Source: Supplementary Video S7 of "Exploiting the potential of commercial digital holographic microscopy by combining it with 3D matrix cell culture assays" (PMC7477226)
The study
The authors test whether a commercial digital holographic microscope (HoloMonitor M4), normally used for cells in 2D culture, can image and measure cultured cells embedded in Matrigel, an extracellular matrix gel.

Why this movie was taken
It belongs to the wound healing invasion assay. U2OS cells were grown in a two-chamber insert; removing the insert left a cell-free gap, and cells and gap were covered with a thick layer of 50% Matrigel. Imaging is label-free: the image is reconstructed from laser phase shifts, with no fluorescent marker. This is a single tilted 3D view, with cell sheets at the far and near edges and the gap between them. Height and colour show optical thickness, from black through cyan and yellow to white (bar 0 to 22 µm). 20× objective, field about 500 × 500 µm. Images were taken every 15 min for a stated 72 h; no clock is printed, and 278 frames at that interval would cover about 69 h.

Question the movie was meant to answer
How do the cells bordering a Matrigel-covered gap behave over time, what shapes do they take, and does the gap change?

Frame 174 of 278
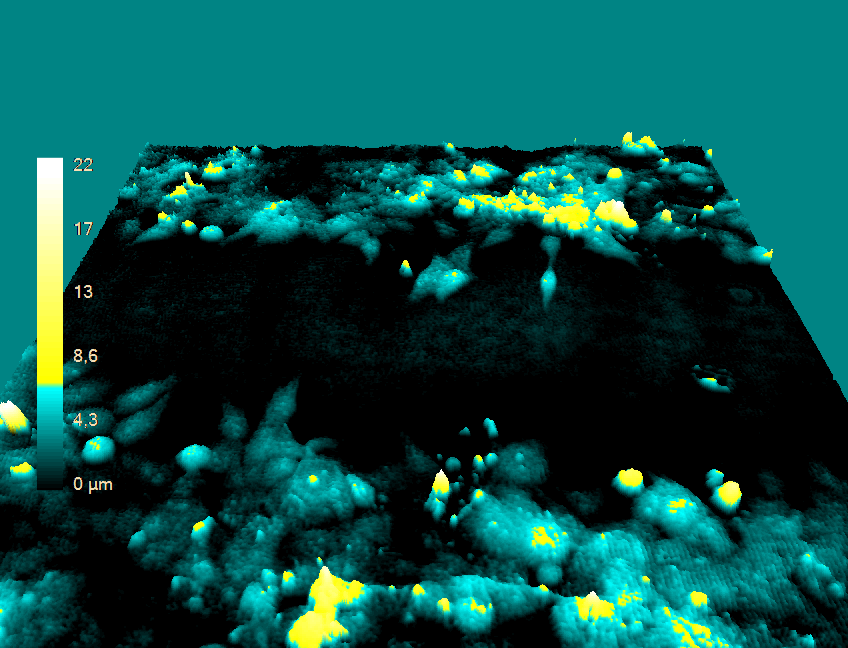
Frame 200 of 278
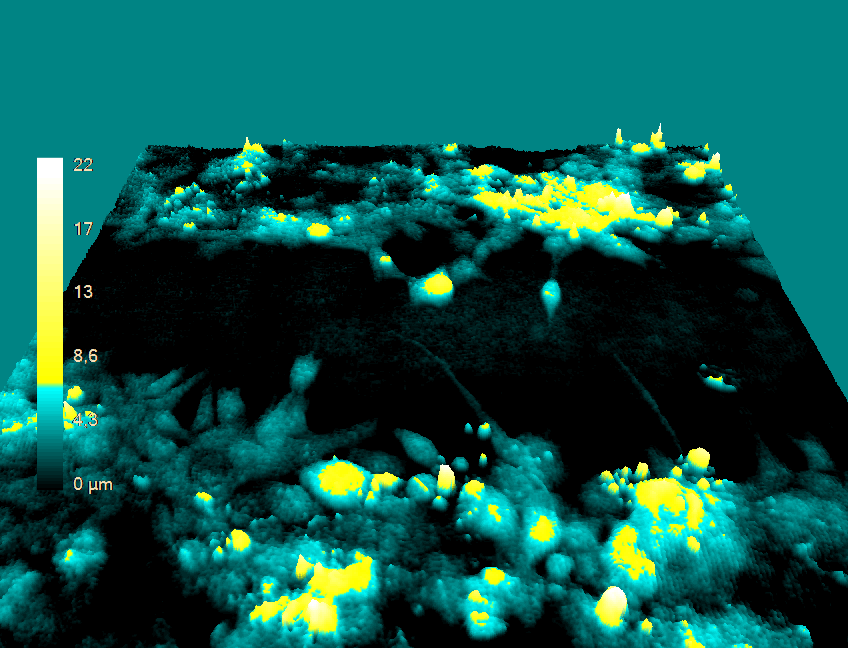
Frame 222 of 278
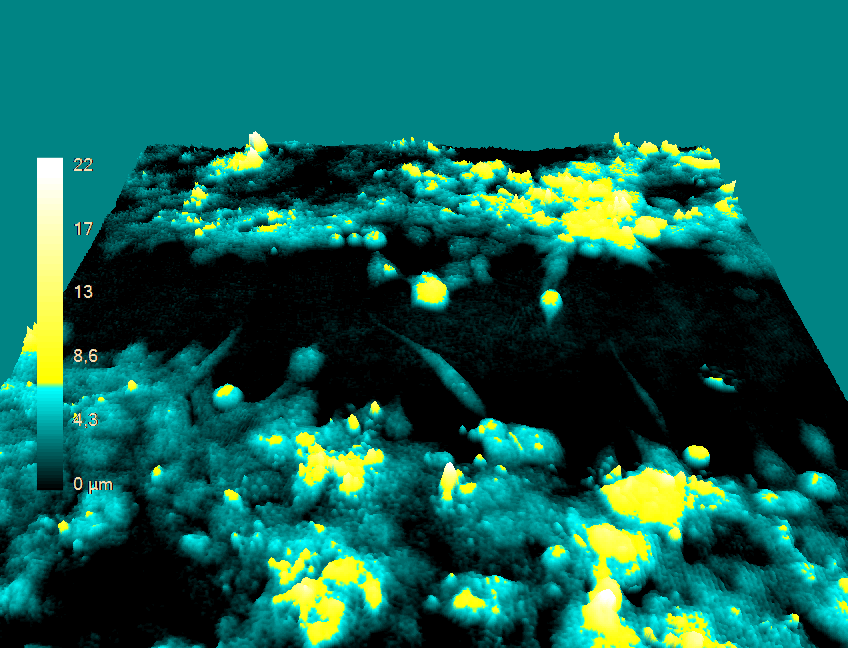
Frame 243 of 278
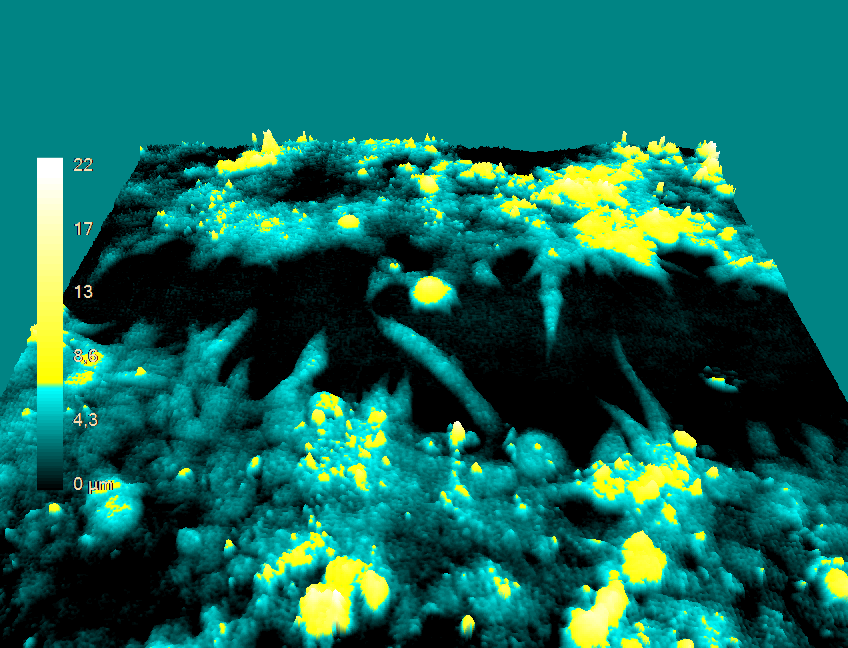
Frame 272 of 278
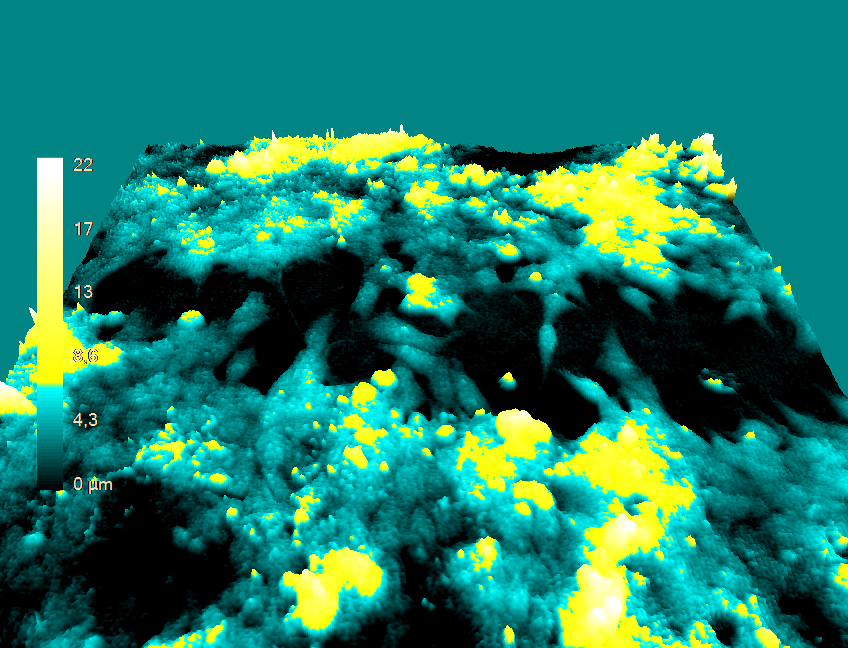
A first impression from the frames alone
Long straight tracks appear in place ahead of cells and later fill out into spindles. Frames 183-198 show two thin, almost straight lines that first appear as faint lengths inside the gap, with no clear tip growing out from a border cell. Both later thicken into cell spindles: the central one by about frames 214-222, the second by about frames 230-243. Mesenchymal cells are known to extend a process before moving the nucleus. Appearance in place is odd, however, and could mean a process too thin to resolve at first, a process dropping into focus, or a gel track strained or digested by traction and then used by a cell. The lines cross the gap in nearly the same direction once perspective is considered, which fits guidance by gel tension between the fronts, but this is a guess.

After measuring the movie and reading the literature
Cells send out thin feelers that later thicken
In one gel-covered gap, two very thin processes lengthen outward from the cell border over several hours and later thicken into spindle shapes; one is seen to start at a border cell, while the start of the other falls where the display is clipped to black.

First, what could not be shown. The base of the central line falls in pixels clipped to black, so its origin at a border cell is inferred. There is no nuclear label, so nobody can see from this movie whether a cell body enters the lines. Raw phase frames, a gel marker and an MMP inhibitor are not available.

The question was whether two straight lines in a Matrigel-covered gap appear in place, perhaps as tracks in the gel later used by cells. The lines are real in both views of this one field, and 2 of 2 become spindles.

The second line does not appear in place. It is absent at frame 176, a stub on a border cell at 178-180, and lengthens at its tip until about 196. The central line also lengthens tipward, but begins as a detached segment and is traceable down to the border only at about 188-194. Onset rises with distance in both (rho 0.91-0.94), at about 11-13 and 26-28 µm/h, and 9 of 9 neighbouring paths in clear gel show nothing.

A fixed tapered line brightening everywhere could fake rising onset, so I tested for it. Time to 20% of the later level still rises with distance, and the signal centroid moves outward by 17 µm in one line and 28 µm in the other, which a fixed shape would not do. Against this, the half-rise time is unordered in the central line (rho 0.1) and weak in the second (0.62), and most positions at 30-60 µm in the second line start together. The fair reading is tip growth first, followed by thickening of much of the shaft at about the same time. In the second line the bulge forms in mid-shaft with dark gaps at its base, so the first reader's sense of 'filling out in place' holds for the thickening, though not for the first appearance.

By the finding's own criterion, a tip leaving a border cell means an ordinary protrusion: met in 1 of 2 lines, likely in the other. Display clipping explains much of the oddness: 97-100% of pixels between the central line's first segment and the blob are zero in frames 176-182.

The uncovered wound showed no such process in 28 sampled frames, which is one field and does not prove a gel effect. The paper shows both lines in Fig. 4b and the central spindle in Fig. 4e without describing the sequence. Long thin pseudopods under a Matrigel overlay are already reported in PMC3275555. What is left is two rough tip speeds: a real but known behaviour.

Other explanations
1. Gel track strained or digested first and then used by a cell. FOR: micro-tunnels are reported under Matrigel; L1 begins detached; L2's bulge appears mid-shaft. AGAINST: ordered outward onset, and L2 starts at a cell. About 2% for L2, 6% for L1. Not testable without a gel marker.
2. A process that already existed comes into focus or thickens past the display floor. FOR: L1's detached start, late base and unordered half-rise. AGAINST: signal shape changes and the tip advances over hours. About 3% for L2, 8% for L1. Raw phase would decide; it cannot be run here.
3. Scratch, fibre or fringe. AGAINST: absent in frames 165-176, shape changes, becomes a spindle. Under 1%.
4. Rendering artefact of the tilted view. AGAINST: same lines in 2D S6. Under 1%.

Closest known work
Nearest: PMC3275555 (opened, passages read). MDA-MB-231 cells invading a cell-free space under a Matrigel overlay become elongated with long thin pseudopods; its movie S2 legend says single cells extend long pseudopods to reshape Matrigel, with micro-tunnels seen. Same: assay type, long thin pseudopods, contrast with fan-like lamellipodia without matrix. Differs: cell line and optics; I did not see its movie.
PMC6089916 (opened): holographic imaging of HT1080 leading protrusions in collagen; different matrix and cell.
PMC6158345 (opened): review of long pseudopods in 3D matrix and of moving the nucleus.
PMC3534040 (opened): microtubule-based invasive protrusions in collagen.
PMC4741718 (abstract only): laminin-induced long protrusions.
Left as new: only rough tip speeds for two U2OS processes in one field.

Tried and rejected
A first kymograph without background subtraction was hard to read. Early displaced paths crossed other cells and were no null (99th percentile 41 for L2); cleaner paths restricted to clear gel replaced them. Thickness levels of 120 and 170 almost never reached; mass centroid inconclusive. Debris drift check failed because the object itself changed shape. My earlier statement that L2 stays joined to its cell throughout is withdrawn: the base has dark gaps at 210-220.

